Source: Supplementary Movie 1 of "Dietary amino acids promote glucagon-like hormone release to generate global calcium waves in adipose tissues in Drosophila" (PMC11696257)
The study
The authors image calcium in the fat body of living Drosophila larvae and adults, and in dissected fat bodies kept in culture, and test what controls it. The fat body is the fly's functional equivalent of mammalian liver and adipose tissue.

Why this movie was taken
It is part of the basic description of fat body calcium in an intact animal. One third-instar larva is held in a narrow glass channel to restrict its movement. The calcium sensor GCaMP5G is expressed specifically in the fat body (Lpp>GCaMP5G) and is brighter when calcium rises. Intensity is shown in false colour on a linear scale, from dark blue (low) through purple to red (higher). Single panel, with the head at the top and the tail at the bottom, as labelled. The printed clock runs from 00:00 to 12:50, read as min:s, which gives about 5 s per frame over 155 frames. The scale bar is unlabelled in the movie; it is probably 500 µm, as in the matching figure.

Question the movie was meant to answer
Does calcium in the fat body of an intact larva change over time, and if so, where and with what pattern?

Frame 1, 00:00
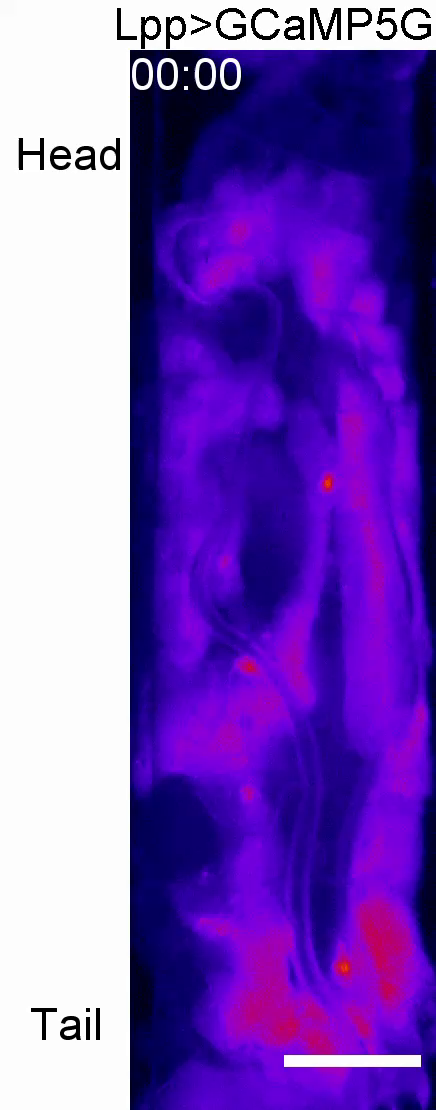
The fat body is a set of thin, folded sheets of large, lipid-filled cells bathed in hemolymph. It stores fat and glycogen, secretes lipoproteins and reads out nutrient state. Here its lobes run along both flanks and spread across the body near the head and tail. The darker spaces between them are probably gut and other organs that lack the sensor, and the thin paired tubes running tailward are probably tracheal trunks.

In fat cells generally, cytosolic calcium is kept low by pumps and raised by release from the ER through IP3 receptors and by entry from outside. Gap junctions in many tissues let such a rise pass from cell to cell. The movie asks whether this happens in an intact larva, where hormones, nerves and body movement are all still present.

At the start, most of the fat body gives a low to moderate GCaMP5G signal with no sharp front. The tail lobes are brightest, patches near the head are modestly raised, and a few cell-sized spots stand out. Calcium may be higher there, but thicker tissue or more sensor would look the same. Only change over time can separate a calcium event from these static differences.

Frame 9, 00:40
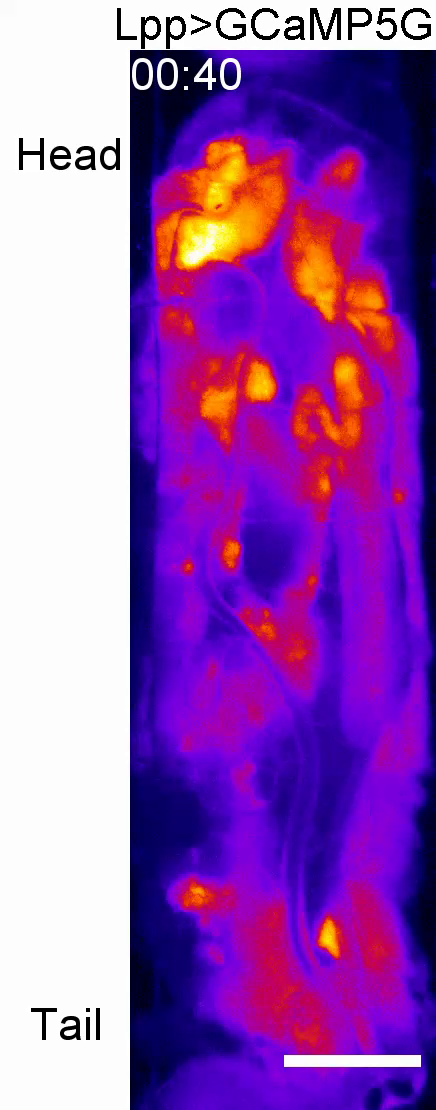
The anterior fat body has begun a calcium rise that is working its way tailward. GCaMP5G climbs first in the lobe just behind the head, clearly by 00:15, and keeps rising to 00:40. The lobe across the midline follows more slowly, and patches farther back join between about 00:20 and 00:40. The larva shortens and then re-extends its front end. Bunched tissue could add some signal, but the rise persists after re-extension, so calcium itself is probably up.

The pattern is not one clean front. Small groups of cells at mid-body and near the tail brighten by 00:15, well ahead of any continuous spread from the head, while much of the flank between stays low. Cell-to-cell spread, perhaps by IP3-driven release and gap junctions, could recruit neighbours within a lobe. The distant foci suggest separate starts or a shared cue, such as a hormone or body movement. The broad tail lobes barely change, so their early brightness was not a new event.

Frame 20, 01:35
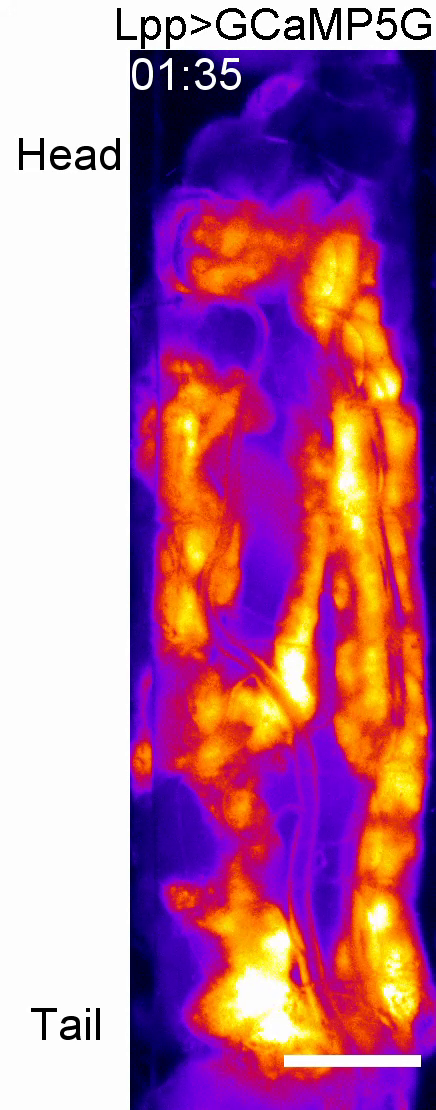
The calcium rise has now swept almost the whole fat body, and the head end is already recovering while the tail peaks. GCaMP5G in the lobe behind the head is highest from about 00:50 to 01:15, then falls clearly by 01:35. The anterior flank peaks around 01:10, and the posterior flank fills in afterwards. The larva's front end stays retracted from 01:00 on, yet the head dims while the tail brightens, so bunching cannot explain this sequence. The head's decline probably reflects pumps returning calcium to the ER or out of the cells.

The tail lobes rise by 01:00, before the posterior flank is continuously active, and scattered cell groups between them enlarge and merge. If the bar is 500 µm, the activity advances at tens of µm per second, fast compared with many gap-junction calcium waves. Local spread probably fills gaps between several starts, with a shared cue, hormonal or mechanical, perhaps timing them from head to tail.

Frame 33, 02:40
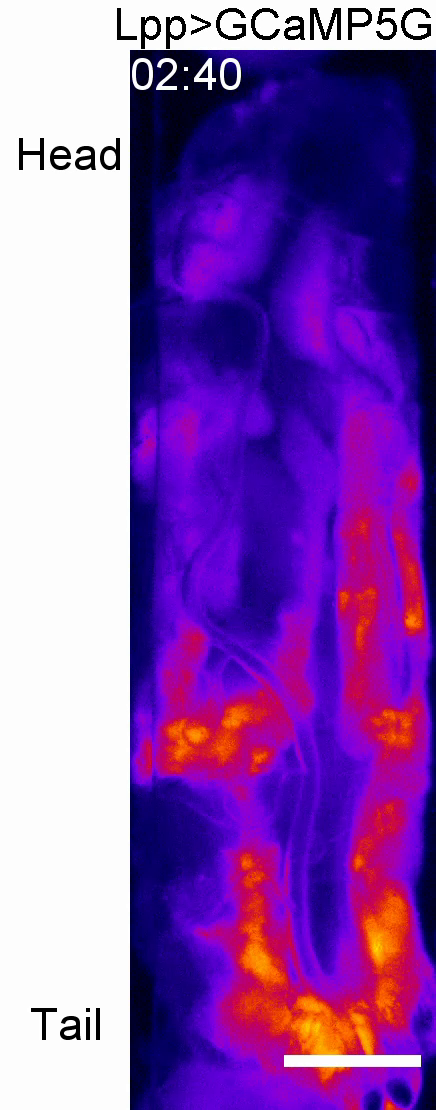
The fat body is now recovering in broadly the same head-to-tail order in which it was activated. GCaMP5G in the lobe behind the head fades steadily from 01:15 and is low by about 02:10 to 02:20. The flanks follow, with one side falling about 15 to 30 s before the other toward mid-body, while the tail lobes stay near maximal until about 02:15 and are still the most active tissue at 02:40. The front end re-extends and bunches again during this time without the head signal returning, so movement is not its source.

The decline is not perfectly smooth. Between 02:15 and 02:20 the signal falls about 17% across the body just as the front end pulls back, so posture or focus may add to the loss in that step. The overall stagger still fits each region running its own transient, roughly two minutes long near the head from start to finish, with a little over one minute above half height. GCaMP5G itself responds within seconds, so the slow decay belongs to the cells: probably IP3-driven release or calcium entry winding down while pumps clear calcium. Recovery is also locally uneven, with a mid-body cluster on one flank staying high after the fat ahead of it has dimmed.

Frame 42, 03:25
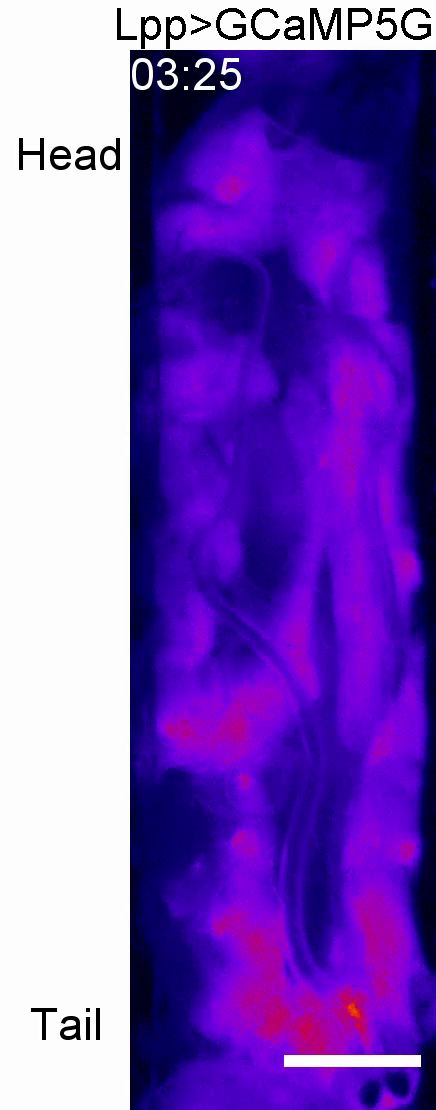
The fat body has now almost finished its calcium transient, and the tail is the last region to recover. By 02:40 the tail lobes have already lost half or more of their GCaMP5G rise, after a decline that began around 02:15. Only their hindmost part holds a clear signal to about 02:50, then fades gradually, leaving one small active spot at 03:25. The flank and the lingering mid-body cluster decline over the same period and are mostly low by 03:20. The active areas break up into small groups of cells as they fade, so neighbouring cells probably differ in how long release or entry lasts, or in how fast their pumps clear calcium.

The tail's rise and fall took roughly two minutes or a little longer, which suggests a response similar to the head's, started later. The tail is again the brightest region, and it has settled at almost exactly the level it held steadily from 00:00 to 00:20. That level is therefore probably its resting one, set by thicker tissue, more sensor or higher resting calcium, rather than the end of an earlier wave. One cell-sized spot in the head lobe is slightly brighter at 03:25, but tissue there is moving, so this is not yet a new rise.

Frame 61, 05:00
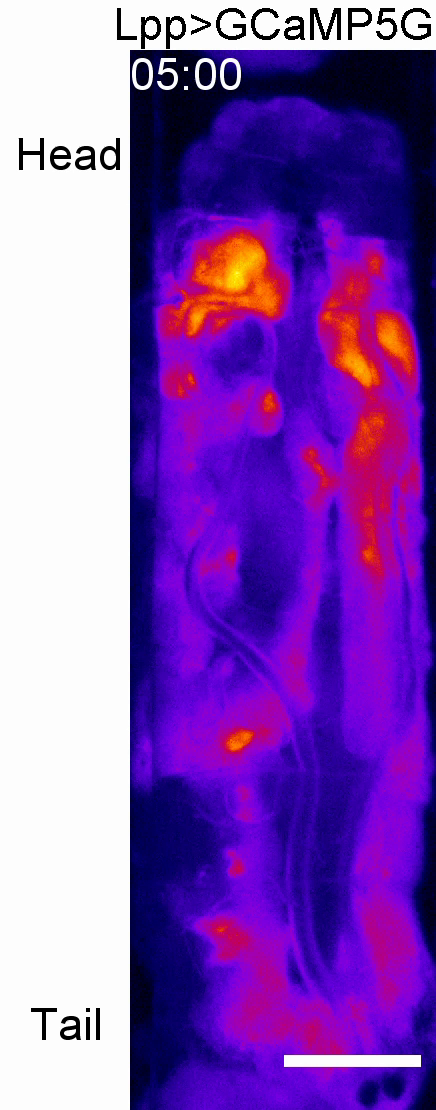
The fat body has started a second calcium rise, so the first was not a single response to being mounted. The earliest sign is not at the head: after the quiet around 03:30, one mid-body cell group brightens faintly from about 03:45. GCaMP5G then climbs along one anterior flank by 04:10 and extends tailward to 05:00. The head lobe on the other side, which led the first time, stays low until about 04:30, then overtakes it in roughly 30 s. The leading side can therefore switch, which argues against one fixed pacemaker lobe. The faint head spot at 03:25 did not grow into this rise.

The head lobe was already active while extended at 04:45 and dim while retracted at 03:55 and 04:30, so bunching cannot explain the signal. The mid-body group stays modest until about 04:30 and then strengthens steadily to 05:00, and another small group near the tail switches on at 04:10. Both are well ahead of any continuous front, while most posterior fat stays low.

The starts are roughly four minutes apart. That gap could reflect ER refilling and recovery of release channels, or a recurring hormonal or mechanical cue.

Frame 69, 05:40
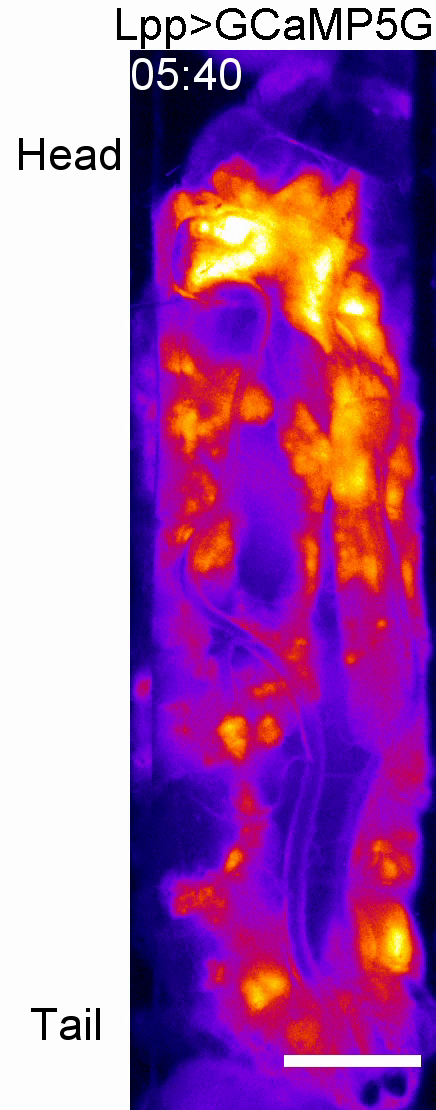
The fat body's second calcium rise is now recruiting the whole body, again with the tail igniting before the fat ahead of it is fully active. Both anterior lobes climb overall, and the head lobe is brighter at 05:25 than at 05:00 with the front end similarly retracted, so calcium is rising beneath the larva's repeated stretching. Activity along the leading flank broadens past mid-body.

The opposite flank responds differently: about three small cell groups are active at 05:00, about ten by 05:25, and by 05:40 they have enlarged and partly merged into fewer, larger patches. Near the tail, discrete clusters rise on both sides from about 05:20, while much of the leading side's posterior flank stays low. A simple relay through those visible cells cannot explain this, although connections out of focus could. More probably, a shared cue, perhaps carried by hemolymph, first triggers the most sensitive cells, which then recruit neighbours. The early mid-body focus fits this, growing in place and gaining an active neighbour.

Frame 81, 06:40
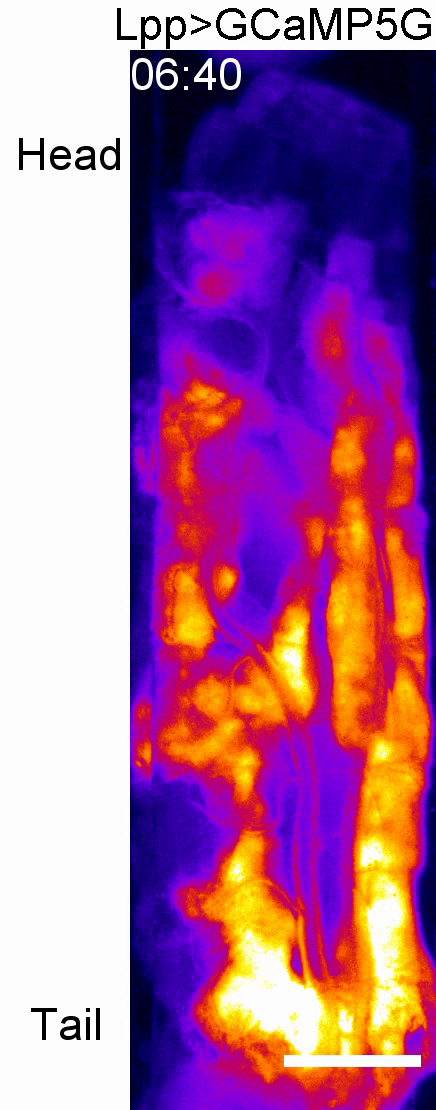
The fat body has handed its second calcium rise from head to tail, repeating the first event's order even though a different side led. GCaMP5G in the head lobes peaks around 05:40 to 05:55, then falls to near its resting level by 06:30 to 06:40 with the front end extended. It stays low when the larva retracts at 06:40, so the loss is real recovery, after roughly two minutes of activity as before. The tail lobes climb steeply from 06:00 and are near the top of the scale by 06:20 to 06:40.

The posterior flank on the leading side fills from both ends. By 06:00 the tail clusters have become a continuous active strip reaching headward, while a low stretch still separates it from the anterior activity. That stretch brightens step by step from about 06:05 and is closed by 06:40, without a second delay. Local spread can therefore run against the overall direction, probably through gap junctions, within a body-wide sequence set by staggered starts. Scattered groups on the opposite flank also enlarge and merge, as expected if early cells recruit neighbours, although independent late responders would look similar.

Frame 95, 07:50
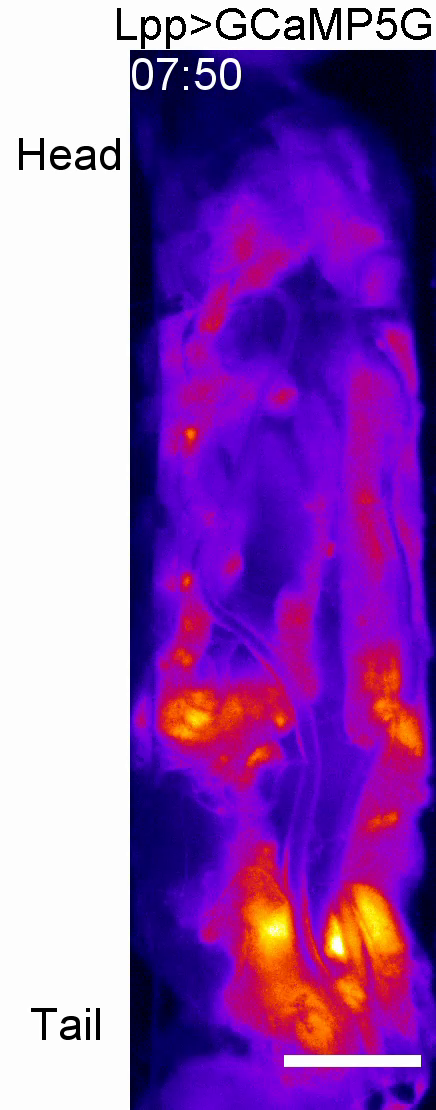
The fat body is ending its second calcium transient, but less tidily than a simple head-to-tail switch-off. Anterior flanks, mid-body and tail lose GCaMP5G signal together, about 15% across the body, almost entirely between 06:55 and 07:00 as the front end pulls back. A nearly identical drop came with the same retraction at 02:15 to 02:20, so posture or focus probably contributes. The signal is not regained when the front end moves forward again by 07:25, so some of the loss may be calcium falling everywhere at once.

Local differences then dominate. The anterior flanks keep fading to low, while the leading side's posterior strip empties in its middle by 07:40, leaving active islands at mid-body and beside the paired tubes near the tail. Mid-body cells on the opposite flank also stay active. Neighbouring cells are probably coupled too loosely to recover together, each ending at its own balance of release or entry against pumping.

The rear edge of one head lobe brightens by 07:20 and stays modestly raised while the larva retracts and re-extends. This may be an early third rise, before the tail has recovered, but shifting tissue leaves it uncertain.

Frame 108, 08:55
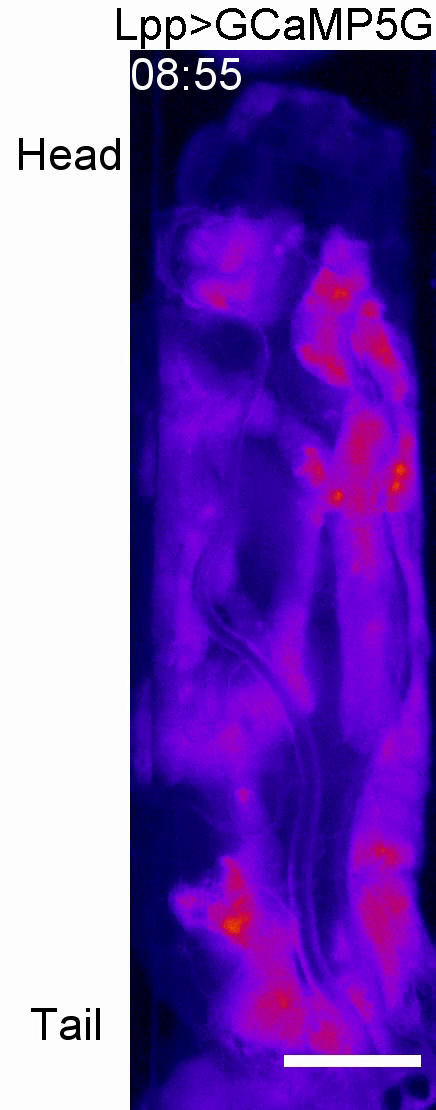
The fat body has finished its second calcium transient and is now firing in smaller, patchier bursts. The tail lobes and lingering mid-body groups lose most of their GCaMP5G signal by 08:20, with the last mid-body activity gone by about 08:30. The possible third rise at the rear of one head lobe stays confined to a few spots and fades by 08:45, so it did not launch a wave.

Cells in the opposite anterior lobe and flank then activate between 08:20 and 08:45 while the front end is extended, so bunching is not the cause. They remain raised at 08:55. This may be the third rise, again about four minutes after the last, but it has not spread continuously.

A cell group at the front of one tail lobe, quiet at 08:35, flares within 5 s at 08:40 together with a few cells behind it. A smaller group at the front of the other tail lobe follows at 08:45 to 08:50. Both are nearly back to rest by 08:55, so these bursts last about 10 to 20 s, far less than the two-minute transients. Their cells probably release calcium without recruiting many neighbours, perhaps because the shared drive is weaker or their neighbours' stores and channels have not recovered.

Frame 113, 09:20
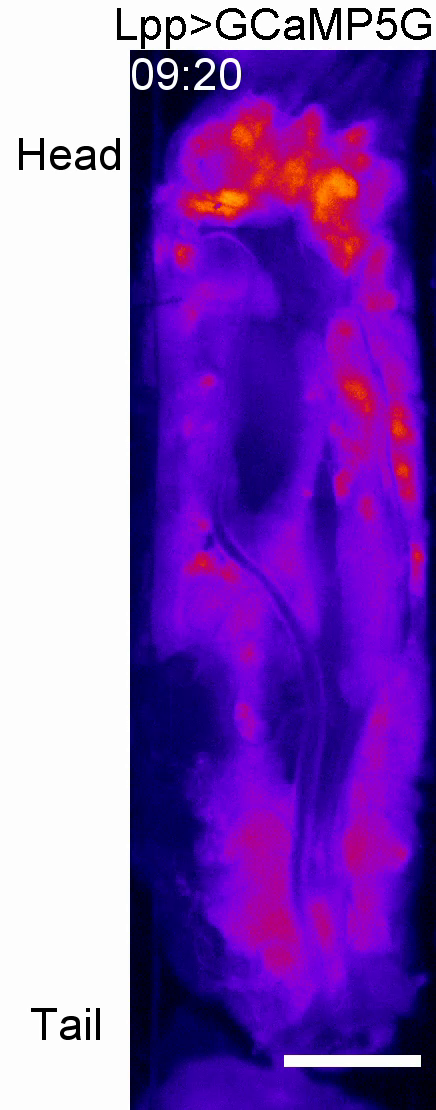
The fat body has now committed to a third calcium rise, with both head lobes recruited. In the lobe that had stalled, cells at the rear edge lead: GCaMP5G climbs there from 09:00 and is intense by 09:10, then the rest of the lobe joins by 09:15. This happens with the head lobes in similar positions, so calcium is rising; the forward shift and crowding of tissue at 09:20 may add to the final brightness. The earlier stalled rise also began at this edge, so these cells may be especially sensitive, recruiting neighbours once those have recovered.

The opposite lobe intensifies more gradually, and active foci extend tailward along its flank. Across the body, a small mid-body focus appears at 09:00 and persists, gaining active neighbours by 09:20, again ahead of any continuous front.

The tail cells that flared at 08:40 are quiet again. The thin strip where they lie keeps the same modest signal it had before the flare, so their burst was brief and left no lasting rise. The broader tail lobes show no clear new rise yet.

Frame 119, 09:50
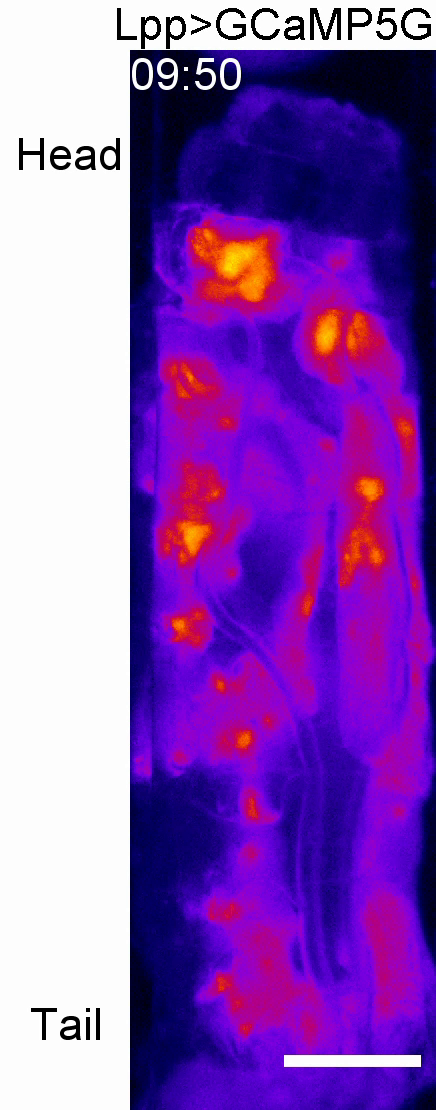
The fat body's third calcium rise is spreading beyond the head, mainly by many small groups of cells switching on along the flanks. In the flank that had been lagging, a small group just behind the head lobe brightens by 09:25, and the mid-body focus and a group ahead of it intensify by 09:35 to 09:40. Cells nearer the head then join more broadly by 09:45, so activation here does not run strictly head to tail. By 09:50 this flank carries a chain of active clusters separated by lower-calcium fat. Such spacing fits a shared cue firing the most sensitive cells first, with gap junctions probably enlarging each cluster afterwards.

The opposite flank also strengthens, but more diffusely. One small group at the front of a tail lobe, where cells flared at 08:40, is bright again at 09:25 to 09:30 and weakens from 09:35. The broad tail lobes still show no large rise, consistent with the tail's later turn in both previous events.

Both head lobes stay active throughout, but at little more than half the peak GCaMP5G signal of the first two rises, so the drive or the releasable calcium may be smaller this time. Their extra intensity from 09:40 coincides with tissue rearranging and may partly reflect bunching.

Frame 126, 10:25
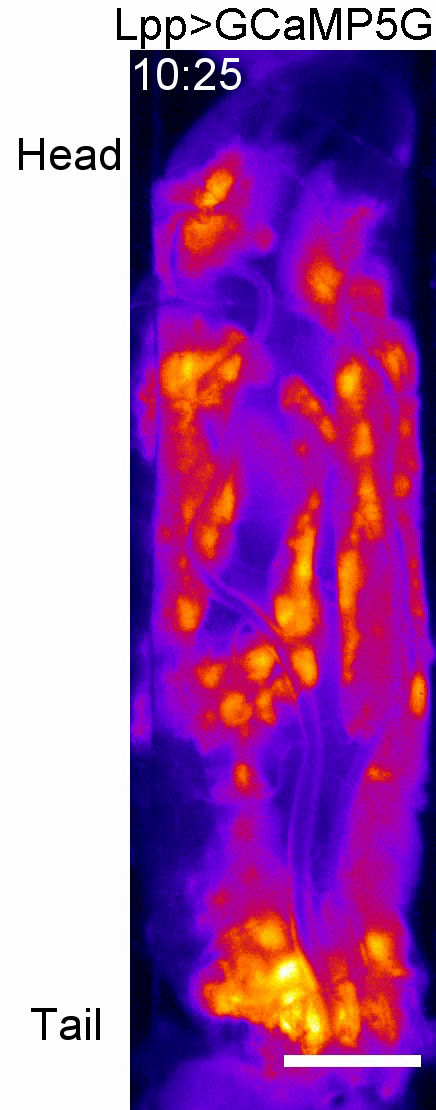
The fat body's third calcium rise has now become body-wide, with the tail igniting across a gap of much quieter tissue. In one tail lobe, the scattered early cells gain brighter neighbours by 10:00, merge into patches by 10:10 and form an almost continuous, intensely active sheet by 10:20. The other tail lobe follows more weakly by 10:25. Fat just ahead of the tail stays mostly low apart from small foci, so the visible tissue again shows no simple relay from the head. This strengthens the case for a shared cue that starts distant sites, with local spread, probably through gap junctions, filling each lobe.

Along the flanks, the separate clusters enlarge and partly join. The narrow midline-facing strip lengthens both headward and tailward from its first focus, as local recruitment predicts.

Both head lobes are dimmer at 10:25 than at 10:00 with the front end extended both times, so recovery there has probably begun while the tail is still rising.

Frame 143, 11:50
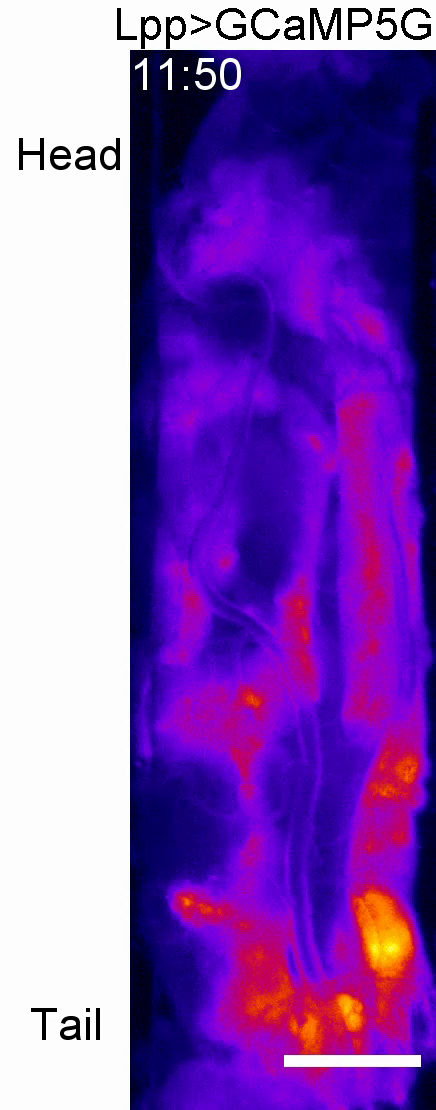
The fat body has passed its third calcium transient to the tail, and recovery again follows from head to tail. The event is weaker than the first two: at its height, around 10:30, only about half as much tissue is strongly active as at the earlier peaks, because many clusters never merge. GCaMP5G in the head lobes falls steadily and is low by 11:10. It stays low while the front end is bunched, so the cells have truly cleared their calcium. The anterior flanks follow by about 11:35, one side sooner than the other.

The leading side's posterior flank, quiet at 10:25, shows the clearest local progression: cells behind the active stretch switch on between 10:55 and 11:20 as those ahead fade, probably recruited through gap junctions. The opposite flank's mid-body clusters merge by about 10:55, yet the fat behind them shows only small foci and never fully activates. The tail therefore did not need that stretch to fire.

Both tail lobes are intense by 10:40. The earlier-starting lobe declines from about 10:50 and is at half height by 11:35, while part of the later one remains high at 11:50, as expected if each region runs its own timed transient.

